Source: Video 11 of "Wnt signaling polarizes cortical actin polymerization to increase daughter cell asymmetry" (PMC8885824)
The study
The authors film Q neuroblasts dividing in living, anaesthetised L1 larvae of the worm C. elegans and test how actin assembly at the cell cortex and Wnt signalling affect the division of one of them, Q.p. From earlier lineage work, the anterior daughter, Q.pa, normally divides to give two neurons, while the smaller posterior daughter, Q.pp, normally dies.

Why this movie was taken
It follows the QR.a and QR.p lineages (right side of the animal) over a long period in a wve-1 conditional knockout made by somatic CRISPR-Cas9; wve-1 encodes a subunit of the WAVE complex, which activates Arp2/3. A matching movie shows wild type. Single panel, inverted greyscale fluorescence (signal dark), spinning disk confocal. The marker is not stated for this movie; elsewhere the paper uses mCherry on plasma membrane and histone in Q cells. Individual cells are not labelled, and orientation is not stated. One frame every 2 min, printed clock 0 to 180 min. No scale bar in the frames.

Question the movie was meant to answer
What do the QR.p daughter cells do after birth when WAVE is removed?

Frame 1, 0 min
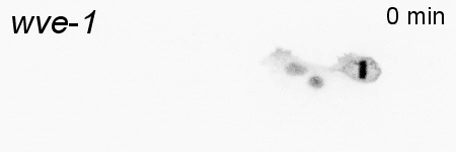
The system is the QR neuroblast lineage, which makes neurons while its cells migrate anteriorly along the larva. QR.a normally gives one neuron and one cell fated to die. QR.p divides unequally, so that the larger QR.pa divides once more into two neurons while the smaller QR.pp dies and is engulfed by a neighbour. Spindle position and cortical mechanics can both set daughter size. WAVE activates Arp2/3 to build branched actin, so removing WVE-1 tests whether that actin helps make QR.pp small, and whether a changed QR.pp still dies.

One cell is now in metaphase: its chromosomes form a compact plate across the long axis, so they should separate along that axis. This is probably QR.p, because two interphase-like nuclei, one next to a faint ruffled membrane, lie on one side as expected for QR.a daughters that have already divided. That side would then be anterior. The dividing cell still extends a tapered process toward them and a ragged membrane fringe, so protrusion is not abolished, perhaps because some WAVE persists or other actin nucleators act. The plate sits somewhat nearer the rounded, presumably posterior end, but daughter sizes are not yet set.

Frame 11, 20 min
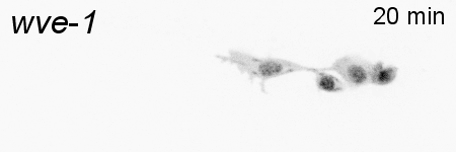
QR.p has divided along its long axis, and two separate cell bodies are present by 4 min. The anterior daughter, presumably QR.pa, is larger and immediately spreads a broad lamella, while its nucleus expands and its chromatin loosens. The posterior daughter, presumably QR.pp, covers about half QR.pa's area at 4-10 min, lamella included; in the matching wild-type movie QR.pp covers only about a third. Losing WAVE therefore seems to have weakened the asymmetry without abolishing it, though this compares one animal of each kind.

QR.pp keeps a dense, compact nucleus. This could be early death, but a full chromosome set packed into a small nucleus would look similar. QR.pp also starts round, then grows an irregular, protruding edge and stays against QR.pa, so it is not simply shrinking into a corpse.

The leading QR.a daughter, probably QR.ap, the future AQR neuron, elongates and pulls away from its small sister, with a lamella and thin spikes in front and a long tail behind. Its motility implies residual WAVE or other actin nucleators.

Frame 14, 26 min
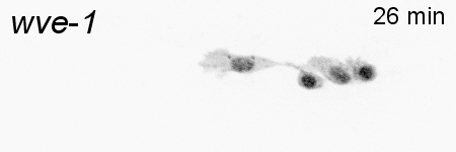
QR.pp seems to be finishing exit from mitosis rather than collapsing. Its dense, irregular nucleus becomes larger and rounder by 24 min, and it keeps small ruffles on the side facing QR.pa. This weakens the early-death reading of its compact chromatin, although apoptosis could still begin later. QR.pp also holds its distance from QR.pa, so the sisters stay together.

QR.pa is polarising: its lamella, spread above the cell at 20 min, now reaches forward past its small neighbour, and its nucleus becomes oval, probably as the cell body stretches behind the lamella.

The leading cell, probably QR.ap, steadily gains distance from its small sister. It loses its side spike and ends with a broad, fan-shaped front, still trailing a thin tail. The three cells behind keep their spacing and shift together, mostly after 24 min, so much of that displacement is probably movement of the worm. The small QR.a daughter retracts its rear prongs and rounds up, which alone does not show death.

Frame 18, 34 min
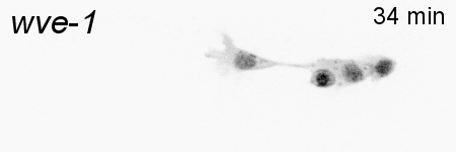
QR.pp is behaving like a living interphase cell. It throws up a spiky ruffle at 28 min and a single lobe at 30 min, then lays a low sheet toward QR.pa. By 34 min its chromatin is paler than that of the small QR.a daughter. Loosening chromatin and renewed protrusion argue against death having begun, but at this age they cannot show that it will survive.

QR.pa flattens its lamella into a low sheet reaching forward beside the small QR.a daughter, and its nucleus becomes rounder and paler. The small puncta near its edges may be vesicles or membrane folds. Its contact with that neighbour is not evidence of engulfment.

The small QR.a daughter keeps dense, clumped chromatin and draws in its tapered rear, ending rounded. This fits its normal death fate without proving it.

Probable QR.ap keeps gaining distance from the cluster, while its broad front splits into two arms and its tail thins. Protrusion is being remodelled, perhaps during steering, and motility persists.

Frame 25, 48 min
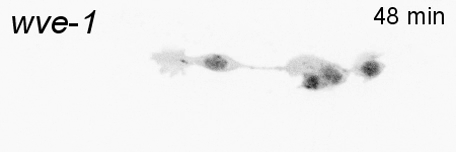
QR.pa is now migrating forward and separating from QR.pp, mostly between 40 and 44 min. It closes on the small QR.a daughter while the gap behind it widens, until only a thin membrane strand seems to join the sisters. QR.pa's forward lamella also broadens into a smooth sheet beside that neighbour, so losing WAVE has not abolished sheet-like protrusion here, perhaps for the reasons already raised.

QR.pp is left behind but stays active: it raises a ruffle that becomes a fan by 48 min, and its nucleus stays full-sized with somewhat paler chromatin. This strengthens the case that death has not begun, without revealing its fate.

Probable QR.ap merges its two arms into one broad front on a narrow neck. Its lead over the cells behind grows until about 40 min, then stalls even though its front stays spread; the shared shift at 48 min is probably worm movement.

The small QR.a daughter becomes angular against QR.pa, its chromatin still dense. Engulfment is possible but not shown.

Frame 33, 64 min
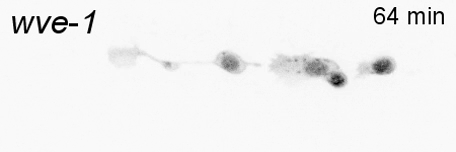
QR.pa overtakes the small QR.a daughter. Its nucleus advances past that cell, fastest between 62 and 64 min, when the small cell also slips backward and ends behind it. QR.pa extends a ragged sheet forward, and its more numerous puncta may be vesicles or membrane folds.

The small QR.a daughter is now round, with very dense, clumped chromatin, strengthening the case for its normal death. Because it ends at QR.pa's rear, the earlier close contact need not have been engulfment.

QR.pp lags further behind, and the strand joining it to QR.pa is gone by 64 min. It nevertheless keeps a full-sized nucleus and replaces its rear-facing ruffle with a faint sheet toward QR.pa, so it remains alive and is perhaps repolarising forward.

Probable QR.ap splits its front into two competing branches by 54 min. One collapses to a small swelling while the other extends far ahead. Its tail retracts and its body rounds without gaining on QR.pp, so the leading process lengthens while the nucleus stalls.

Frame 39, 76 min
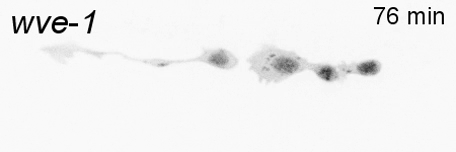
QR.pa migrates past its neighbours: its nucleus closes on probable QR.ap and, mostly in the last 2 min, pulls clear of the small QR.a daughter, leaving a tapered rear that still touches it. Its front broadens into a ragged, spiky lamella, so it is still crawling with lowered WAVE, or on other actin nucleators.

QR.pp withdraws its forward sheet to a blunt tip by 74 min, then sends out a ragged process that reaches the small QR.a daughter at 76 min. Its nucleus stays full-sized, if more oval, and this renewed protrusion is living behaviour more than an hour after birth.

The small QR.a daughter becomes teardrop-shaped, and its chromatin looks less dense at 76 min. That weakens the case for ongoing death, though a focus change could contribute. Its contacts with both neighbours do not show engulfment.

Probable QR.ap's leading process lengthens by nearly half. The small swelling keeps its distance from the nucleus, so growth is mainly at the distal, growth-cone-like tip.

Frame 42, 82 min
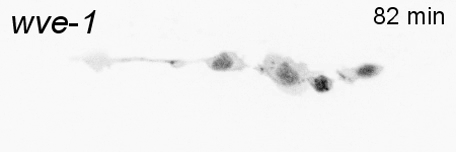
QR.pa pauses and loses its clear front-rear polarity. It spreads a ragged lamella up to the rear of probable QR.ap at 80 min, then draws most of it back by 82 min, leaving a narrow, spot-bearing process in front and broad membrane beside and behind its nucleus. The nucleus tilts and looks paler but gains no lasting ground on its neighbours. The cell may be reorganising its protrusions, or slowing before its expected division, though its chromatin shows no mitotic condensation.

QR.pp stays protrusive: its forward process shortens, touches the small QR.a daughter again at 80 min, then separates as a ragged prong. Its body tapers behind, and it shows no rounding or fragmentation.

The small QR.a daughter alternates between paler and very dense chromatin, ending round and dense, so the paler look at 76 min was probably focus or rotation and death remains possible.

Probable QR.ap's leading process shortens by about a sixth, mainly distally, and its growth cone shrinks: outgrowth has given way to retraction, at least for now.

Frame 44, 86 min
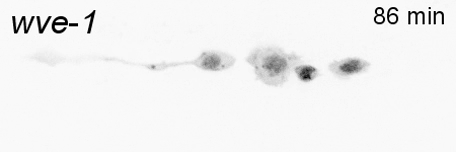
Probable QR.ap resumes outgrowth. Its leading process regains about a quarter of its length by 84 min and then holds, so the retraction ending at 82 min was brief, as expected of an exploring growth cone. Most of the gain again lies beyond the small swelling, while the nucleus stays level with QR.pa, so the process extends without pulling the cell body ahead.

QR.pa briefly repolarises, with a broad fan in front and a tapered rear at 84 min, then spreads a ragged lamella around much of a rounder outline by 86 min. Its nucleus gains no ground on QR.ap. Protrusion without progress fits unstable polarity, and its chromatin still shows no mitotic condensation.

QR.pp bridges to the small QR.a daughter at 84 min, then draws back into a short, tapered body with a low membrane skirt. Its oval nucleus stays intact, with no sign of death.

The small QR.a daughter looks pale and stretched at 84 min but compact and dense at 86 min; the blur suggests focus, leaving its fate open.

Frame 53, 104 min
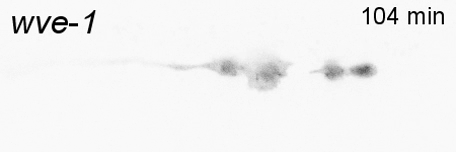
QR.pa and the small QR.a daughter part abruptly. The gap between them jumps by over half by 88 min, when QR.pa shows a broad front and a tapered rear pointing at a thin spike on that cell, as though a stretched contact had just given way. QR.pa gains nothing on probable QR.ap in that step, while the small cell ends a quarter closer to QR.pp, so much of the jump looks like the small cell recoiling backward. Only afterwards does QR.pa advance, closing by a third on probable QR.ap and spreading a ragged lamella against its rear. QR.pa's chromatin remains uncondensed, so division is not imminent.

The small QR.a daughter settles beside QR.pp and keeps its forward spike. It turns paler within one 2-min step while QR.pp is unchanged, which is fast for chromatin and more like a change of tilt or depth, so it says little about death.

QR.pp keeps an intact oval nucleus and extends faint membrane over this neighbour, so about 100 min after birth it shows neither death nor division.

Probable QR.ap's process stays long, but its tip is too faint to measure; the dimming around 94-100 min is probably focus drift.

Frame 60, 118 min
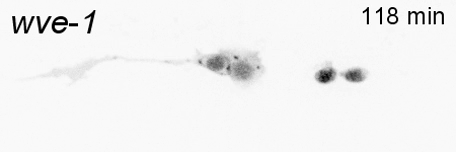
QR.pp is protruding again: a faint lobe of membrane stands over the gap in front of it at 106 and 112 min, and at 116 min, when the small QR.a daughter tilts away, the lobe sits at QR.pp's front shoulder, clearly apart from that daughter. It overlies the small cell again at 118 min. QR.pp's nucleus stays oval and intact, without signs of death or division.

QR.pa closes on probable QR.ap late and abruptly. Their nuclear spacing changes little until 116 min, then falls by about a third by 118 min, leaving the cells overlapping. Before this, QR.pa mostly spreads ragged lamella sideways and rearward, so protrusion is poorly aligned with travel. Part of the widening gap behind it at 118 min is probably worm flexing. Its chromatin stays uncondensed.

The small QR.a daughter withdraws its forward spike by 112 min and becomes compact. Its chromatin jumps from pale to very dense in single 2-min steps while QR.pp's barely changes, so tilt or depth is a likelier cause than dying; it neither fragments nor is visibly engulfed.

Probable QR.ap's process now ends in a broad, branched growth cone with a pointed tip. Its swelling shrinks to small spots and its soma rounds, without clear lengthening.

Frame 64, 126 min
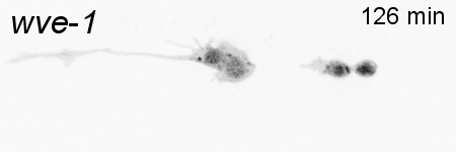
A protrusion now reaches ahead of the rear pair. A faint sheet lies in front of the small QR.a daughter by 120 min; at 122 min that daughter also extends a denser tapered stalk that meets the sheet, then broadens into a tapered body behind a ragged lamella. The stalk is the daughter's own and is living behaviour. The sheet could be part of it, or the lobe QR.pp raised earlier, now carried forward over its neighbour. The daughter's chromatin pales over the same steps, but such rapid swings are weak evidence either way. The dark bar facing QR.pp at 126 min is perhaps a membrane fold or vesicle, but it appears in one frame only.

QR.pp keeps an intact nucleus and a pointed contact with this neighbour. It becomes rounder and looks denser than its neighbour by 126 min, but it shows neither fragmentation nor a mitotic plate.

QR.pa stays pressed against probable QR.ap, swapping a ragged edge for a smoother outline and then a broad lamella. Its gap to the rear pair widens by about a quarter, mostly by 122 min, so that pair does not catch up. QR.pa's chromatin remains uncondensed.

Probable QR.ap narrows its branched growth cone to a small side swelling without clear net lengthening, while thin spikes project near its soma, though they could be QR.pa's.

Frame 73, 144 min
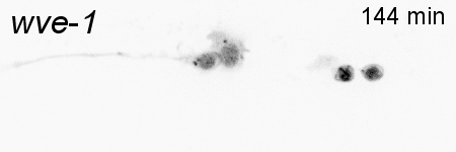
The small QR.a daughter stays alive and changes shape repeatedly, and the sheet ahead of the pair behaves as a separate structure from its own prong. When the daughter tilts away at 138 min the sheet stays over the gap toward QR.pp, and at 140 min the daughter's tapered prong lies below the sheet. QR.pp is therefore a plausible source of the sheet, although the join is hidden. The daughter's chromatin swings between dense and paler, with no trend toward fragmentation. The dark bar seen at 126 min was still there at 128 min. The oblique band at 144 min could be condensed chromatin or a membrane fold, and one frame cannot show a mitotic plate.

QR.pp, over two hours after birth, keeps an intact nucleus and a membrane point toward this neighbour at constant spacing. It is surviving so far and shows no division.

Probable QR.ap loses the side swelling and refines its process into a thin fibre reaching the edge of view, so any lengthening cannot be measured.

QR.pa remains against it, shifting its ragged lamella to one side without advancing. This suggests migration has stalled, and its chromatin remains uncondensed.

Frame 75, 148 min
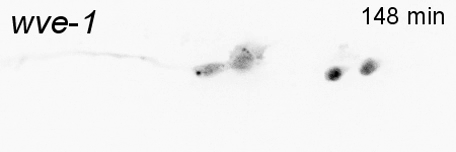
The worm probably flexed or rolled between 146 and 148 min. Probable QR.ap, the small QR.a daughter and QR.pp all become tilted the same way, and spacing changes abruptly: the gap between QR.pa and the rear pair falls by about a quarter, while the gap within each pair widens. These shifts are therefore poor evidence of migration or lost adhesion.

Before that, the small QR.a daughter extends a short prong forward at 146 min, so it is still alive, with the faint forked sheet lying above the prong. Its oblique band becomes a dense spot at the front edge beside clumped chromatin, with no separating chromosome sets, which argues against mitosis. By 148 min it is compact, and the tilt leaves the faint membrane over the gap between it and QR.pp rather than at its front, which favours QR.pp as the source of the sheet without proving it.

QR.pp keeps an intact oval nucleus; its forward point is not visible at 148 min, perhaps from tilt or focus. Probable QR.ap keeps its long process while its soma looks stretched, and QR.pa's ragged lamella now points rearward, again poorly aligned with forward travel.

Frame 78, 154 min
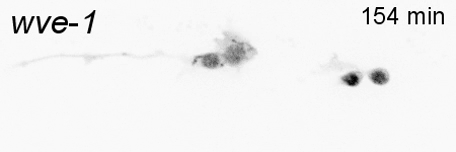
Most of the spacing changes seen at 148 min now reverse, supporting worm flexing or rolling rather than migration or lost adhesion. The front pair's nuclei come back together by over a third and the rear pair's by about a fifth, while the gap between QR.pa and the rear pair widens again by about a quarter, mostly after 150 min.

QR.pp becomes rounder, with an evenly speckled, intact nucleus, and regains a faint point toward the small QR.a daughter by 152 min. It remains alive at over two and a half hours, without division. From 152 min the forked sheet ahead of the pair trails back above its neighbour into the gap at this point, so QR.pp probably owns it and is growing a forward process past the small cell.

The small QR.a daughter keeps clumped chromatin and tapers forward by 154 min, beneath the sheet.

Probable QR.ap rounds its soma, disperses its dense front spot and grows a small side swelling along its process, perhaps a nascent branch. QR.pa's lamella still points sideways and rearward.

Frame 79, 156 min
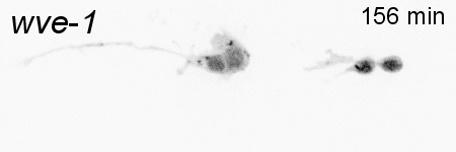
The small QR.a daughter is actively protrusive: a slender, tapered process now leaves its front, below and separate from the faint forked sheet, which reaches further ahead. The sheet's rear end fades at this cell's upper front edge in this frame, but it trailed back to the gap at 154 min, so it may simply pass over the cell; QR.pp remains the likelier owner. The daughter's chromatin becomes more evenly speckled, and the oblique bar reappears at the front edge, apart from most of the chromatin, more like a recurring membrane fold or vesicle than a mitotic plate.

QR.pp keeps a full, intact nucleus and a point touching this neighbour at unchanged spacing, so it is still alive and undivided.

QR.pa draws in its rearward point and rounds up, with a broad lobe to one side. Probable QR.ap loses the side swelling that looked like a nascent branch, while a short forked process projects near its soma. The rear pair shifts backward together, and sideways opposite to the front pair, so the wider gap is probably worm flexing.

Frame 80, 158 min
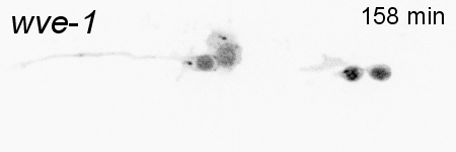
All four nuclei shift forward together by a similar amount, while the rear pair also drops sideways, so most of this displacement is probably worm movement rather than crawling.

The small QR.a daughter draws in its slender front process to a faint stub within 2 min, although fading focus could exaggerate the loss. Its chromatin becomes coarser and denser, with a paler centre, and the bar at its front edge changes tilt and becomes wedge-shaped. No separating chromosome sets or fragments appear, so clumping still indicates neither mitosis nor death. The faint sheet persists ahead even as this cell's own process shrinks, and shows no clear join to its front, so an origin in QR.pp behind it remains the better reading.

QR.pp keeps a speckled, intact nucleus and its point toward that neighbour at unchanged spacing, so it remains alive and undivided.

Probable QR.ap loses most of the short forked process near its soma but keeps its long fibre. Its nucleus separates slightly from QR.pa's, perhaps through flexing, while QR.pa retains its sideways lobe.

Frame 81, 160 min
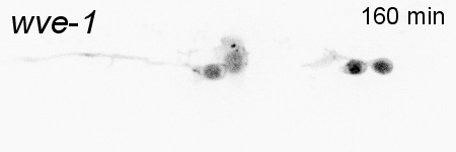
Probable QR.ap is still reworking its neurite. Its dense front spot spreads into a streak at the base of the process, and a faint forked projection now stands on the opposite side of the fibre from the one fading at 158 min. A tiny side spike also appears along the fibre, too brief so far to call a branch. The long fibre shows no clear net lengthening.

QR.pa narrows its sideways lobe, and its nucleus becomes more oval, with uncondensed chromatin and no sign of forward travel. The front pair shifts backward and sideways while the rear pair moves the opposite way sideways, so worm flexing probably explains most displacement.

The small QR.a daughter loses its front stub and separate bar, and its chromatin gathers into a dense central mass within a paler rim, without fragmenting. The sheet ahead becomes spikier, and a strand runs back from it to this cell's upper edge, where it is lost against the cell. The strand could end there or pass over the top to QR.pp, so it does not overturn QR.pp's likelier ownership.

QR.pp keeps an intact nucleus and its contact point, still alive and undivided.

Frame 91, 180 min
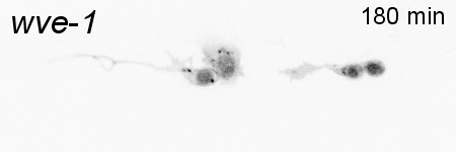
QR.pp reaches the end of the movie, nearly three hours after birth, alive and undivided, with an intact, speckled nucleus, and probably with a forward process. A strand from the sheet runs flat along the small QR.a daughter's upper edge toward QR.pp at 162 min. When that daughter tilts away at 164-168 min, the sheet stays in place and a faint strand bridges the gap to QR.pp, clearest at 164 min. From 172 min the strand passes above the daughter's own short front prong, so the two protrusions are distinct. By 180 min the sheet resembles a growth cone on a narrow stalk, its tip about a fifth further from QR.pp's nucleus than at 160 min. QR.pp therefore seems to be taking on a neuron-like shape, although no neuronal marker shows that it differentiates and the strand crosses the neighbour too closely for certainty.

The small QR.a daughter also survives, keeping a nucleus with recurring dense spots in front, without fragmenting. The pair's nuclei end about a fifth closer.

Probable QR.ap keeps its side spike, which branches and ends as a small loop, suggesting a lasting branch; its fading tip leaves length uncertain. QR.pa stays beside it, protrusive, and never visibly divides.

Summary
The QR lineage makes neurons from migrating cells, and unequal division normally accompanies death of the smaller daughter. Cell identities and the anterior direction here are inferred. QR.p is in metaphase at 0 min and has divided by 4 min into a larger, spreading QR.pa and a smaller QR.pp, so some asymmetry remains, but QR.pa covers only about twice QR.pp's area, against nearly three times in the matching wild-type movie. QR.pp's compact nucleus then expands and its edge ruffles. QR.pa crawls forward from about 40 min, overtakes the small QR.a daughter at 62-64 min, overlaps probable QR.ap by 118 min, and then stalls, still extending lamella. Probable QR.ap crawls ahead early; from about 40 min its body stops gaining, and from about 60 min its leading process elongates into a long, remodelling, neurite-like fibre. QR.pp and the small QR.a daughter sit together behind from about 88 min. A sheet ahead of them, probably QR.pp's, becomes a growth-cone-like tip on a stalk by 180 min. All four cells are still present, and none visibly dies or divides after QR.p's division.

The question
In this animal QR.pp survives and probably grows a process. Its nucleus is full-sized at 64 min, evenly speckled at 154 min and intact at 180 min, with no fragmentation or engulfment, and it does not divide. In the matching wild-type movie QR.pp is round and dense by about 140 min and breaks into fragments at 150-156 min, so the surviving cell has outlived that death by about half an hour. The process is less certain. A lobe lies at QR.pp at 116 min, the sheet trails to QR.pp at 152 min, and a faint strand bridges to it at 164 min, but the small QR.a daughter lies in the way. A likely chain is that less branched actin gives a less unequal division, leaving QR.pp large enough to live; a surviving Q.pp that becomes neuron-like without dividing is one outcome considered for other mutants of this lineage (PMC11125515). QR.pa does not divide here, but neither does wild-type QR.pa by 180 min. One animal of each kind cannot prove the cause or that survival is permanent.

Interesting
1. The small QR.a daughter, normally fated to die, also persists, with its own prongs (140-156 and 170-180 min) and no fragmentation. Its wild-type counterpart becomes a dense ball, shrinks at QR.pa's front and is gone by about 146 min, although that lineage seems to start younger. WAVE loss may affect Q.a's division, death or engulfment in both branches. Survival to 180 min is fairly sure; the cause is not. Test with a caspase reporter, QR.a daughter sizes and engulfment mutants.

2. QR.pa makes broad lamellae that often point sideways or rearward (82-86 and 118-154 min), with little advance. Wild-type QR.pa also ends rounded with lamella on several sides, from about 130 min, so this may be normal behaviour near a destination rather than misdirected protrusion without WAVE. Sure of the behaviour, doubtful of any defect. Test by comparing protrusion angle with nuclear speed in many animals, while confirming WVE-1 loss.

3. Probable QR.ap lengthens its process while its body stalls (64-76 min). Wild-type QR.ap does something similar from about 98 min, having started younger, so this switch from crawling to neurite growth is probably normal differentiation. The side spike that becomes a loop (160-180 min) has no clear wild-type match here, so branching may be less restrained. Sure of the stall, unsure of the branch. Test with a QR.ap membrane marker, more wild-type controls and QR.ap-specific WVE-1 rescue.

